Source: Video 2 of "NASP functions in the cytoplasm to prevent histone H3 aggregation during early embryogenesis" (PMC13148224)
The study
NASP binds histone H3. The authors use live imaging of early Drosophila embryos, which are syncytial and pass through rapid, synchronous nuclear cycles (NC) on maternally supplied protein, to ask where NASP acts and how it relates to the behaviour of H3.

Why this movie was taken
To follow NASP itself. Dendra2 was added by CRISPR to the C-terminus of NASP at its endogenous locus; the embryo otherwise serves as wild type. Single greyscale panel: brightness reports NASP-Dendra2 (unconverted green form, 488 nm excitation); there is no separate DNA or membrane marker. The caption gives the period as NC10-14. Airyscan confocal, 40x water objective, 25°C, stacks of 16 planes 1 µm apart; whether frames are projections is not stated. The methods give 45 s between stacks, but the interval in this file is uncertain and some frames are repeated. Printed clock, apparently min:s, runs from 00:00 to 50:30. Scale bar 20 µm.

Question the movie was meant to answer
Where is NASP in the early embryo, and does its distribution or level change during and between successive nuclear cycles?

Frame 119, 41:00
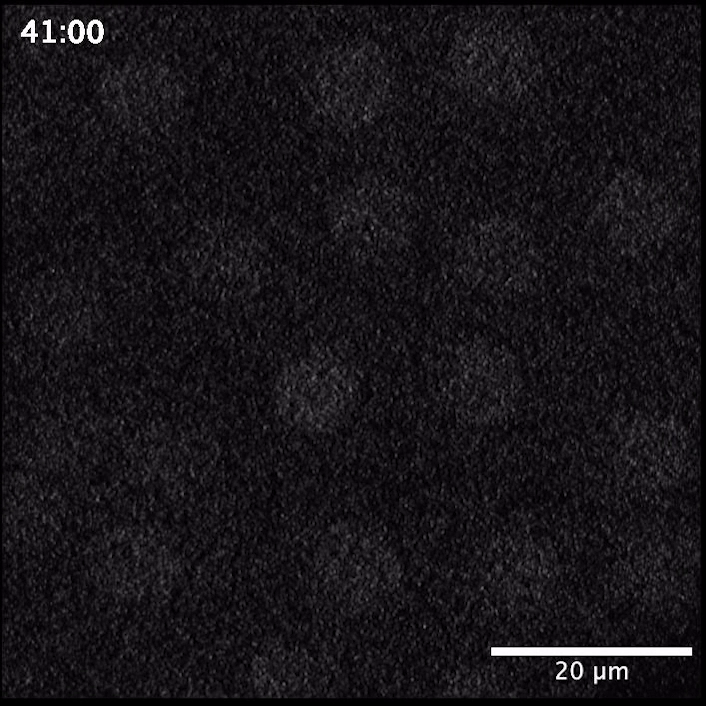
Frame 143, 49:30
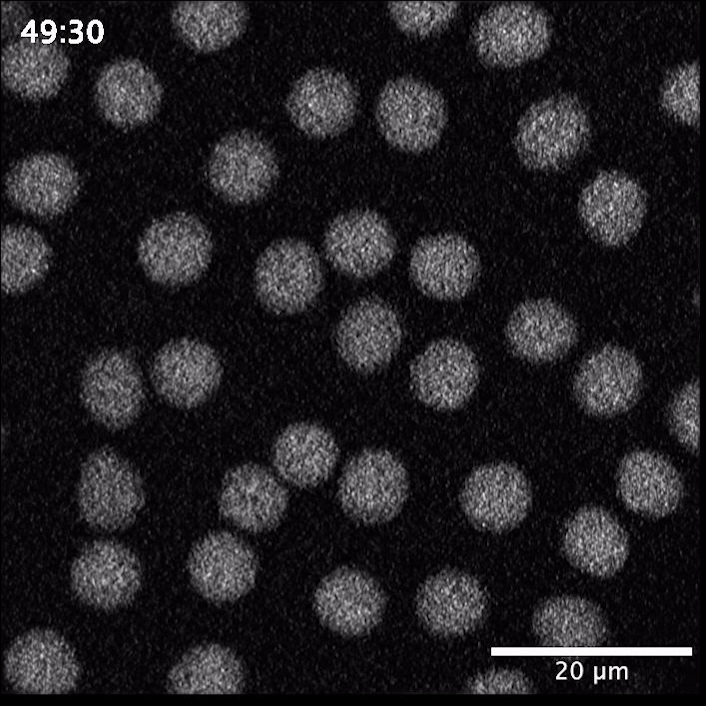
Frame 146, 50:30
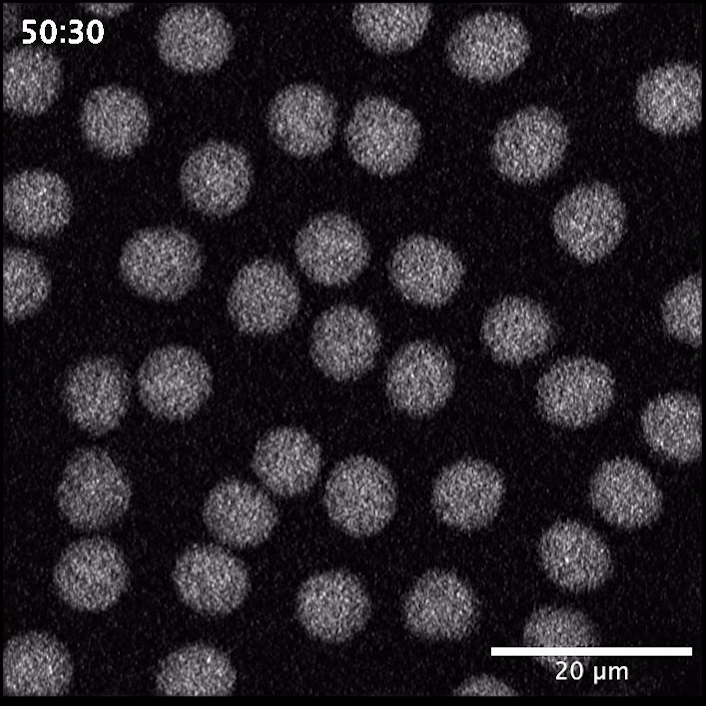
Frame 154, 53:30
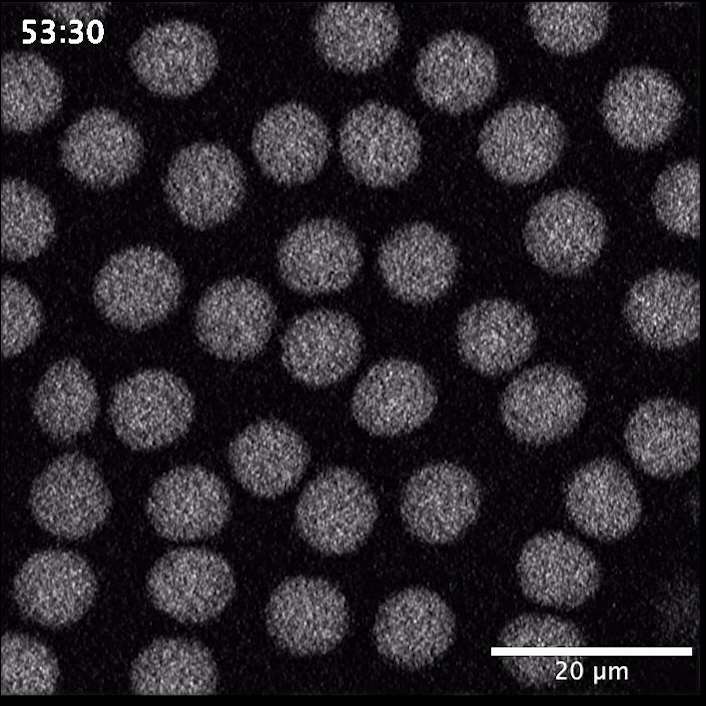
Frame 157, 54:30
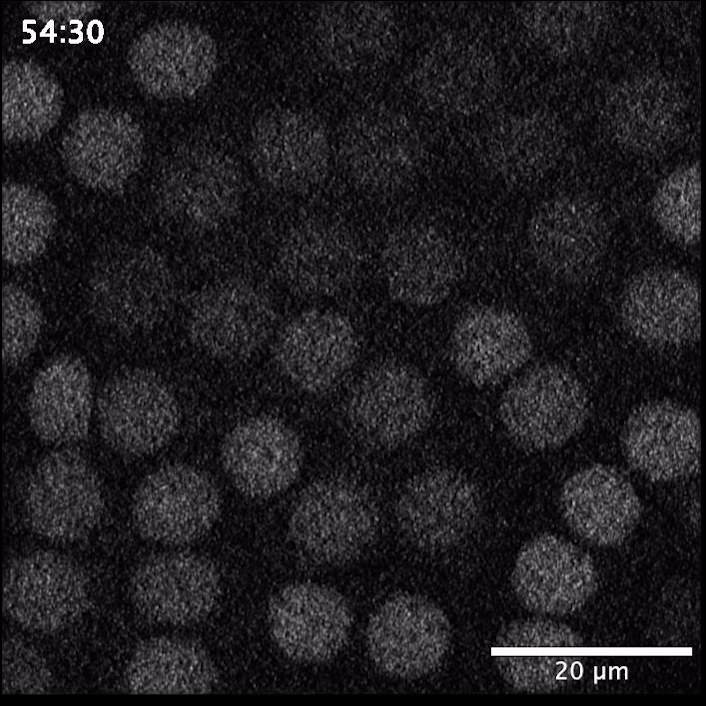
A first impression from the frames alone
A slow-filling, oval, late-releasing NC12 nucleus lies where one NC13 nucleus is later lost. Seen: at 47:00-50:30 an NC12 nucleus at the left-middle edge is dimmer and more oval than most. It can be followed to 53:30 as the small oval nucleus there, and at 54:30 it still holds NASP. It is probably the oval edge nucleus noted as the last to empty at 55:00. After mitosis the same neighbourhood holds a tight cluster of NC13 nuclei, and one nucleus of that cluster dims from 64:00 and disappears by 69:30. Established: nuclei with damaged or incompletely replicated DNA can be delayed and their daughters can drop from the cortex (nuclear fallout). Inference: these may be successive stages of one defective lineage, so slow NASP loading and late release would be early signs of a nucleus that will be eliminated. Identity is lost during about 4.5 min without nuclear signal, so descent is not shown.

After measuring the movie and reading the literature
One late nucleus, one lost nucleus, link unsupported
In one fly embryo a small, dim nucleus was the last in view to release the histone chaperone NASP before division, and in the next generation a nearby nucleus faded and dropped from the surface, but position matching gives no support for the second descending from the first, and occasional loss of nuclei is already well known.

The proposed lineage cannot be tested directly, and the indirect test came out against it. NASP leaves nuclei during mitosis, so mother and daughters cannot be followed. When cycle-13 nuclei were paired with cycle-12 mothers by position, the lost nucleus was given to the suspect mother in 0 of 600 small-shift fits and 0 of 30 near-best fits over a wide range of shifts.

The two end points are real. In syncytial fly embryos nuclei divide almost together. In cycle 12, 1 of 29 measured nuclei (U) still clearly holds NASP at 55:00, a 10.4 robust-sd outlier; nothing else in three cycles exceeds 3.6. Since NASP disperses at envelope breakdown, U is probably about one stack late into mitosis. It was the most oval nucleus early and became the smallest before division. The late signal rests on one stack: U is not a top outlier one stack earlier and is only weakly high one later.

In cycle 13, 1 of 47 fully tracked nuclei (F) fades to 0.61 of the field median and shrinks while the other 46 keep a scale of 0.94 or more; neighbours close over it. This looks like nuclear fallout, though its depth was not seen.

The first reader's link between slow filling and late release fails. U fills on time at 13% lower signal; the slow filler is its neighbour L, equally dim, which releases with the rest. Dimness may simply be depth.

The matching has limits. It works on simulated fields, 76-90% of daughters correct, but the real field fits less decisively, and the layer drifts by a nuclear spacing or more within an interphase. An abnormal division would also break its assumptions. I put descent at about 12%. U fits somewhat better as mother of F's surviving partner (49 of 600), which would contradict the idea.

The H3.2 movie shows no clear case by eye, 0 of 1. The source paper does not discuss the event in the passages read; Fig. 3 shows an apparently earlier cycle and averages, and Fig. S2 only validates the line. The nearest known work already reports 1.3 fallen nuclei per wild-type cycle 10-14 embryo, with 40% of doomed wild-type nuclei delayed in metaphase. What remains new is one nucleus whose lateness is visible through NASP. Its cause is untested.

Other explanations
1. One defective lineage, U to F: about 12%. For: same neighbourhood, both abnormal. Against: 0 of 600 and 0 of 30 fits. A minority of wide-grid fits listed in a check did give F to U (3 of 28), at lower total scores.
2. U is mother of F's surviving partner G: about 15%. For: 49 of 600 fits and 4 of the 20 best shifts. It would make the late nucleus's daughter a survivor, against the claim. Against: G goes more often to the neighbour at (145,408).
3. F comes from another mother in the patch, for example (137,288) or (145,408), possibly after crowding or spindle contact: about 73%. For: these mothers take most of the best shifts and F and G lie close. Against: the match is weak and no spindle is visible.
Each option above is about F's or G's descent; these are judgements, not computed posteriors.
4. U only lies lower or is cut by the section: may explain dimness, small area and part of the ovality (L is equally dim), not late release.
5. Repeated frames, bleaching, saturation, splice: rejected as causes; neighbours in the same frames are unaffected.
6. F lost by tracking error or sideways exit: rejected; it fades in place by eye.

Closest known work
Nearest, PMC9507124 (opened at keywords): fallout in Wolbachia-cross and wild-type Drosophila embryos. Wild-type cycle 10-14 embryos average 1.3 fallen nuclei (N=85); fallout is almost exclusively at telophase-to-interphase; about 70% of doomed nuclei had lagging or bridged chromosomes; 40% of wild-type ones delayed metaphase exit. Same: occasional fallout in normal embryos, sometimes after a delay. Differs: chromosomes visible, descent known, delay at anaphase. Left as new here: only that a late nucleus can be seen by its NASP release, in 1 nucleus.
PMC3566930 (opened at keywords): mof mutants, asynchrony and Chk2-linked fallout; cites Sullivan 1993 on anaphase delays in individual nuclei (title only seen; search in a check did not find it). Differs: mutant.
PMC13197460 (opened at keywords): heat raises local crowding and division asynchrony before cortical nuclei are lost. Same: crowding and asynchrony. Differs: heat stress.
PMC10058107 (not opened, search only): NASP as maternal-effect H3-H4 chaperone.

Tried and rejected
Mother-daughter matching with small shifts; simulation then showed it fails when the true shift is large (correct mother 0.08 at 100 px against 0.88 at 0), so a wide grid scored by total cost was run. A first wide grid scored per mother favoured shifts near the grid limits and is not relied on. Measuring the flow through mitosis in the H3.2 movie was inconclusive: poor fit and a step at the search limit at anaphase. The onset fit at frames 133-136 contained noise detections and was not used. Two scripts failed on software versions and gave no data. A dim early-NC14 nucleus near the left edge was seen but not linked. Lower-right dim nuclei at the embryo's curvature were set aside. Statement in my first version that U, a neighbour or no mother fit about equally is withdrawn.

